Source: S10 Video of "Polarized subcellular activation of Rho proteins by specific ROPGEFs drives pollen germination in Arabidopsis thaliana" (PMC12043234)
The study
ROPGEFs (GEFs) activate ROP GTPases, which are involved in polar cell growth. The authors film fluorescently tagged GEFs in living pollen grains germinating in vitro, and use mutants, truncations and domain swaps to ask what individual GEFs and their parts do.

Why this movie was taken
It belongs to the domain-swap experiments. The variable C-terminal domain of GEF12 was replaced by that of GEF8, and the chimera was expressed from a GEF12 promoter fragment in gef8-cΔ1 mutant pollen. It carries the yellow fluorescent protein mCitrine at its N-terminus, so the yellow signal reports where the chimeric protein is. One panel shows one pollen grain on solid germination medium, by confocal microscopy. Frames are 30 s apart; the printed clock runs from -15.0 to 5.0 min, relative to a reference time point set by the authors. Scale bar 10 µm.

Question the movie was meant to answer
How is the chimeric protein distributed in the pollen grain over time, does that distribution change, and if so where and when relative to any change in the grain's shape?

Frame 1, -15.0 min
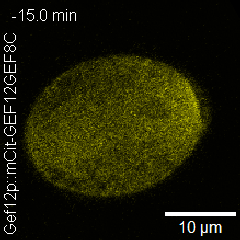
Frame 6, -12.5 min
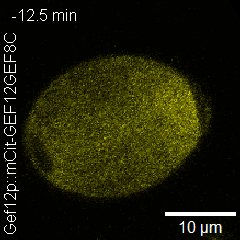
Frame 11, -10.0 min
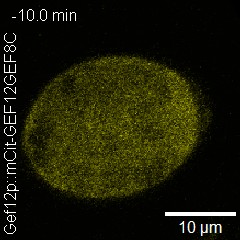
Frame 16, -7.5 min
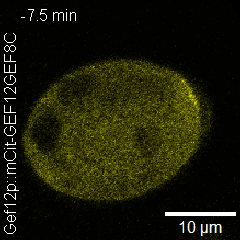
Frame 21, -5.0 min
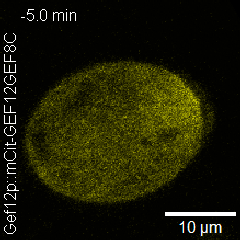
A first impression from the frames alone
The polarised GEF12-GEF8C pool forms, disperses and re-forms at the same end before germination. Seen: a broad cap is present from -15.0 min, is largely gone by -11.0 to -10.0 min, and returns from about -8.0 min at the same end, with no bulge at any of these times. Established: ROP GEFs mark polar sites in tip-growing cells, and GEF-ROP feedback can build patches. Inference: the cell keeps a positional cue (receptor-like kinase, lipid, aperture wall, actin) while the GEF comes and goes, so site choice may be a series of attempts and not one steady build-up. Uneven cytoplasm or focus drift could contribute.

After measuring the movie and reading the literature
Pollen polarity patch fades, then returns before germination
In one pollen grain an engineered growth-switch protein gathers at one end, fades by about half for some three minutes and gathers there again before the tube emerges; the paper already reports this come-and-go behaviour for the natural proteins.

In the one grain of this chimera on film, the tagged protein is gathered at one end, fades for about three minutes and gathers there again before any bulge. With the outline refitted in every frame, that end is 1.75-1.90 times as bright as the rest until -12 min, 1.39-1.48 from -11 to -8 min, then up to 2.01; the rim follows. The dip is deeper at the germination site than in all 13 other sectors tested, at rim and beneath it. The rest of the grain stays level. The loss is partial, the first build-up precedes the film, the site shifts by about 10 degrees, and another fall comes just before emergence.

What causes it is untested. No movie carries a free fluorophore beside the GEF, and all are single planes. A tilt is possible, since the grain moves slightly as the cap returns, although size and edge sharpness do not track the cycle. The signal is mainly a deep cloud rather than a thin membrane patch, and a reviewer called this construct fuzzy.

In other movies, one grain each, the rim fades and returns at the site in 3 of 5: GEF8, GEF11 and GEF12 with the GEF9 C-terminus. GEF9 does not show it. The unswapped GEF12 rim shows no such dip, which favours specific recruitment at the rim. Yet the cytoplasm beneath its germination site does dip, more than in any other sector and as much as GEF8's. The broad part of the cap is therefore not evidence for the GEF8 C-terminus.

The paper already makes the main point: GEF8, GEF9 and GEF11 accumulate, disappear after minutes and reappear, and Fig 1B marks two accumulations for GEF8 and GEF11. For the chimera it plots 13 grains and reports frequency and strength; its stills skip the low phase. The authors already speak of exploration and establishment. In 2015, ARO1-GFP vesicles were shown pulsing beneath the future site, twice in half the grains.

The first reader's stored cue and series of attempts remain unproved. Return to the same end fits a persistent cue, but half the excess never left and could seed the return, and no attempt is seen to fail. What is left as new is one chimera grain showing a known behaviour. Counting episodes in the published traces, and imaging beside a free fluorophore, would settle whether the C-terminus transfers pulsing. I score the finding real, ordinary and mostly reported.

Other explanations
1. Cytoplasmic or vesicle rearrangement alone (about 28%). For: deep broad signal; dark vacuole-like areas move in during the low phase; GEF12 subcortex dips at its site; ARO1-GFP vesicles pulse there. Against: the chimera rim also dips (0.36), the GEF12 rim does not (0.06). Needs a free fluorophore.
2. Cap leaving the optical plane by drift or rotation (about 10% as main cause). For: single plane; in-mask total falls about 13% and recovers; the grain moves about 4-6 px as the cap returns; new dark areas enter the plane. Against: ratio correlates weakly with size (-0.11) and edge sharpness (-0.33); rest of grain steady. Not excluded without z-stacks.
3. Bleaching, saturation, rescaling or splicing (under 2%): the signal recovers, the rest stays near-flat, no duplicated frames.

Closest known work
Nearest, opened: PMC12043234 (the source): the same phenomenon for GEF8, GEF9 and GEF11; chimera traces plotted, its loss and return not described.
Nearest independent, opened: PMC4404733 (Vogler 2015): ARO1-GFP vesicles accumulate transiently beneath the future site, 'two knocks on the door' at 18 and 12 min before germination in the example; two peaks in 50% of grains (30 analysed). Same: repeated pre-germination pulses at one site in Arabidopsis pollen. Different: vesicle-associated protein, not a GEF; 3-min frames, z-stacks.
Abstracts only: PMC6070293, PMC10569529: yeast polarity patches that appear, disappear and relocate.
Left as new: only that this chimera, in one grain, goes through the loss and return before any bulge.

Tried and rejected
A fixed-mask angular map was blurred by drift and a watershed version split the grain; both discarded. The third segmentation's rim band fell in the halo and is not used. The fixed-ROI check kept the site pattern but gave swings up to 0.40 elsewhere in the main movie (site 0.44) and 0.52 for GEF12, so swing size alone proves nothing; the registered peak-trough-peak test replaced it. Focus, bleaching and duplicated frames were tested and do not account for the cycle, though tilt is not excluded. Dispersal into the cytoplasm was not supported: the rest does not rise.

